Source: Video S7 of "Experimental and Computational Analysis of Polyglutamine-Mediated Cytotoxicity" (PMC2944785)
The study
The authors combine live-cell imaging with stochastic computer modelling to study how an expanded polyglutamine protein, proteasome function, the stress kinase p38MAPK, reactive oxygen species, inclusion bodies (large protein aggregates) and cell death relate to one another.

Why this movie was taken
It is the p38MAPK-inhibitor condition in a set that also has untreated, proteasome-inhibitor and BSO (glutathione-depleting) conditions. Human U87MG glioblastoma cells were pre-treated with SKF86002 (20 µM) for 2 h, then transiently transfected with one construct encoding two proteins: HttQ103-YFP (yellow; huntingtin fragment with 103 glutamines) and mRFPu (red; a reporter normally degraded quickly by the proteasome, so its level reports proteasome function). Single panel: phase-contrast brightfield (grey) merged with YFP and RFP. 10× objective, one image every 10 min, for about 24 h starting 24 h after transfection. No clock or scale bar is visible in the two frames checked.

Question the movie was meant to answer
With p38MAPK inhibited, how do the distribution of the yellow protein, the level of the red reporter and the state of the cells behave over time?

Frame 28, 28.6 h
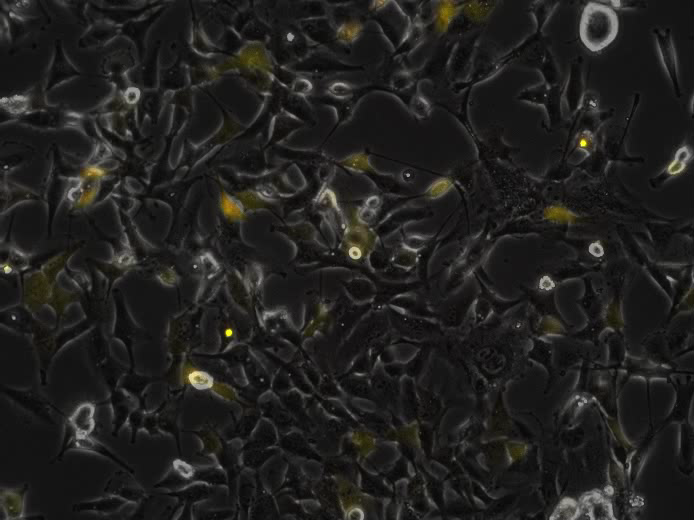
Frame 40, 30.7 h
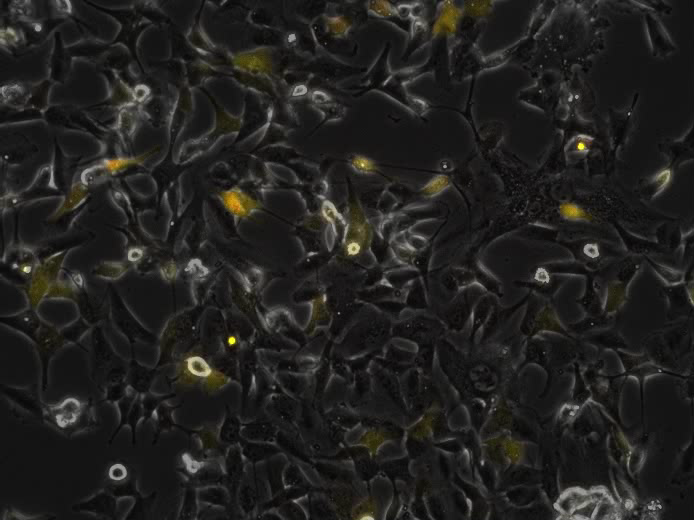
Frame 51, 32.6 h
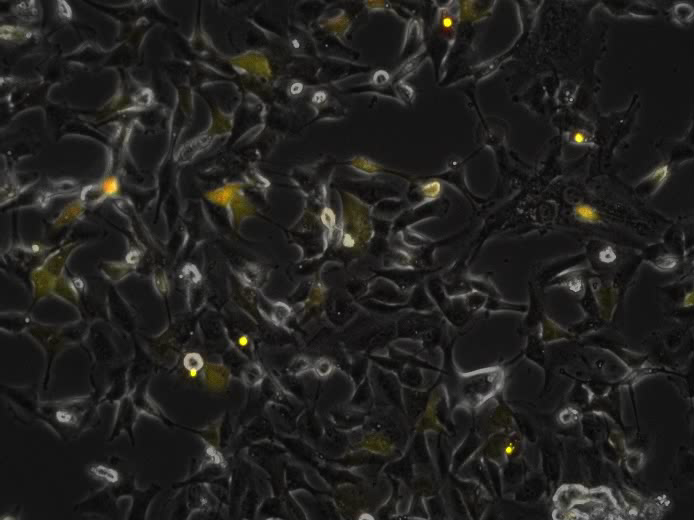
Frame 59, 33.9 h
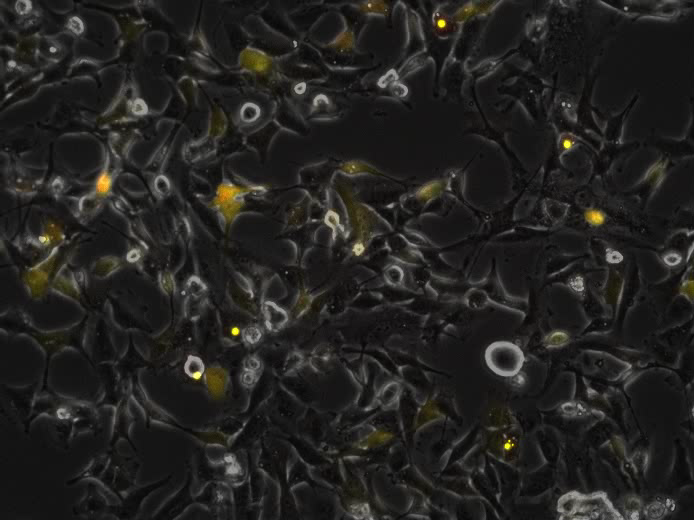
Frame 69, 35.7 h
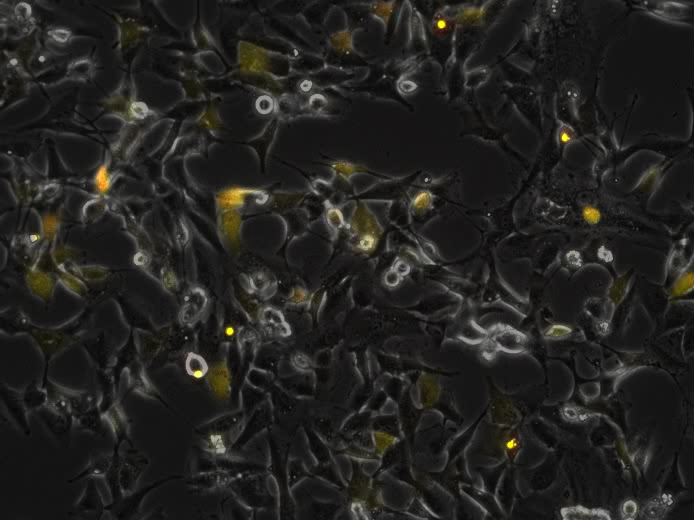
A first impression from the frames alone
An early inclusion keeps enlarging for about 20 h while mRFPu in the same cell stays low. Seen: the focus is small at 27.4-28.8 h, soon after the diffuse pool drains, and clearly larger by 46-48 h. mRFPu beside it stays faint and the cell body shows no new diffuse HttQ103-YFP. Established: one construct encodes both proteins. Inference: continued inclusion growth would show that the construct is still being expressed. Low mRFPu would then mean working clearance rather than expression shut-off. The upper-right inclusion, formed about an hour later, does not visibly enlarge, so that host may have stopped or slowed synthesis. Inclusion growth rate could act as a built-in synthesis control for the proteasome reporter, which the background does not mention. Display saturation and focus drift limit confidence.

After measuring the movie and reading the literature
An inclusion keeps growing while reporter stays low
In one cell that packed almost all its visible yellow huntingtin into a single spot, the spot kept gaining signal for about 16 hours while the red proteasome reporter outside it stayed near the detection floor; newly made protein joining the spot is the simplest reading and is already known from earlier work, and the movie does not show that the cell was clearing the reporter well.

What cannot be tested comes first. No translation block, bleaching or unsaturated data exist for this movie, so neither continued synthesis nor working clearance is demonstrated. What can be tested is whether one inclusion, in one cell, really gained yellow protein while red outside it stayed low.

It did. Video S8 shows the same field at the same times without brightfield. The focus appears at about 27 h and the visible diffuse pool is gone by about 28 h. From 28.6 to 44.6 h its area rises from 32.5 to 52 px and its clipped green sum, which needs no model, from 10.7k to 16.0k. The upper-right and lower-left inclusions also grew at first, then nearly stopped over frames 71-121 while the target continued; drift of the whole field cannot do that. Ring red has zero slope, against about 80-90 in two faster-growing cells. The sudden enlargement at 46-48 h follows host shrinkage and contraction and should not be counted.

New synthesis is the simplest source, but inferred. The cell held about 16.4-17.6k green units before the focus formed. The fitted inclusion exceeds this; the clipped sum at 44.6 h does not. Most S8 pixels read zero, so a dim pool could hide.

The step to good clearance is weaker. Growth with low red occurs in 2 of 7 tracks here, 3 of 41 untreated and 8 of 54 with proteasome inhibitor, and some of these are double spots or dead hosts. Growth rate rises with red in the two larger sets (rho 0.54 and 0.55), which shared expression or shared failure of degradation would both give; relative growth in the inhibitor set does not correlate. Two inspected inclusions grew with almost no red under proteasome inhibitor, and one enlarged after its host lysed. Inclusion growth is therefore not a safe synthesis gauge in these movies.

The paper does not measure inclusion size. It assumes continuous synthesis, its simulations let inclusions grow as monomer vanishes, and its inhibitor example visibly enlarges; Figs 3 and 5 give only frequencies, death and mean red. In HEK cells, growth over 16 h with a depleted cytosol, fed by newly made protein, was shown directly (PMC6322900).

Verdict: a correct observation of a known behaviour, with an overstretched inference about clearance. Unsaturated YFP stacks with a translation block, and a stable red protein from the same transcript, would settle it.

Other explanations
1. Defocus or saturation bloom. For: saturated single-plane video; the final jump follows host contraction. Against, for 28.6-44 h: neighbours stop while the target goes on; area above the constant-flux maximum, which itself depends on the fitted peak. A second, flat-top fit failed to run, so no independent model check. Likelihood 0.1 for the steady phase, 0.6 for the jump.
2. A dim residual pool, hidden by black clipping, being collected. For: 78-87% of pixels read zero; the clipped sum stays within the original pool. Against: near-steady gain for 16 h, ring green 0-2 since about frame 24. Likelihood 0.25.
3. Swelling or decompaction at constant content. For: core saturated. Against: the fitted peak is 591 to 661, not falling; it does fall at frame 141, inside the confounded end. Likelihood 0.1.
4. Low red from weak second-cistron output, detection floor, or red hidden under the saturated core, not clearance. For: under proteasome inhibitor, two inspected small inclusions (S4 tracks from frames 19 and 30) grow over 15 h with ring red at 1-5. Against: host viability there unchecked. Likelihood 0.5.
5. Enlargement is not a clean synthesis readout. For: 1 inclusion in S4 rises from 7.4k to about 11k (frames 31-49) after its host lost red and looks lysed in S3. Against: one case, possibly focus or uptake by a neighbour. Not quantified.

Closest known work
Nearest: PMC6322900 (opened). EGFP-HDQ72 aggresomes in live HEK cells grow over 15-16 h while the cytosol is depleted under continuous expression, and two-colour SNAP labelling shows newly made polyQ joining existing aggresomes. Same: sustained growth with a depleted cytosol, source of material shown. Differs: no proteasome reporter in the cell, no p38 inhibitor.
PMC8368079 (opened): in yeast, growth rises with cytoplasmic mHtt, which is replenished by synthesis; the proteasome is not typically overwhelmed. Differs: yeast, hours.
PMC3873573 (opened): Httex1 with an IRES-linked mKate2 as expression reporter. Differs: stable second protein, flow cytometry.
PMC3011017 (opened): soluble oligomers; no growth rates found in passages read.
PMC2662425 (abstract only): GFPu does not accumulate in R6/2 neurons.
Left as new: only the pairing of growth and low mRFPu in the same cell, and the untested idea of growth as an expression control.

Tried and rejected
Composite-movie profiling failed at an edge pixel; S8 used instead. Flat-top disc fit failed on an infeasible start, left undone. Field-wide focus, lamp or display drift: rejected, since inclusions diverge over frames 71-121. Duplicate frames: none. Constant-flux blur: rejected for the steady phase. The statement that the neighbours are simply flat: corrected, both grew early. Growth beyond the original pool: kept only as model-dependent. The 46-48 h jump: rejected as clean growth. Growth with low red as special to p38 inhibition: rejected, also seen untreated. Growth-red relation inside S8: too few inclusions.

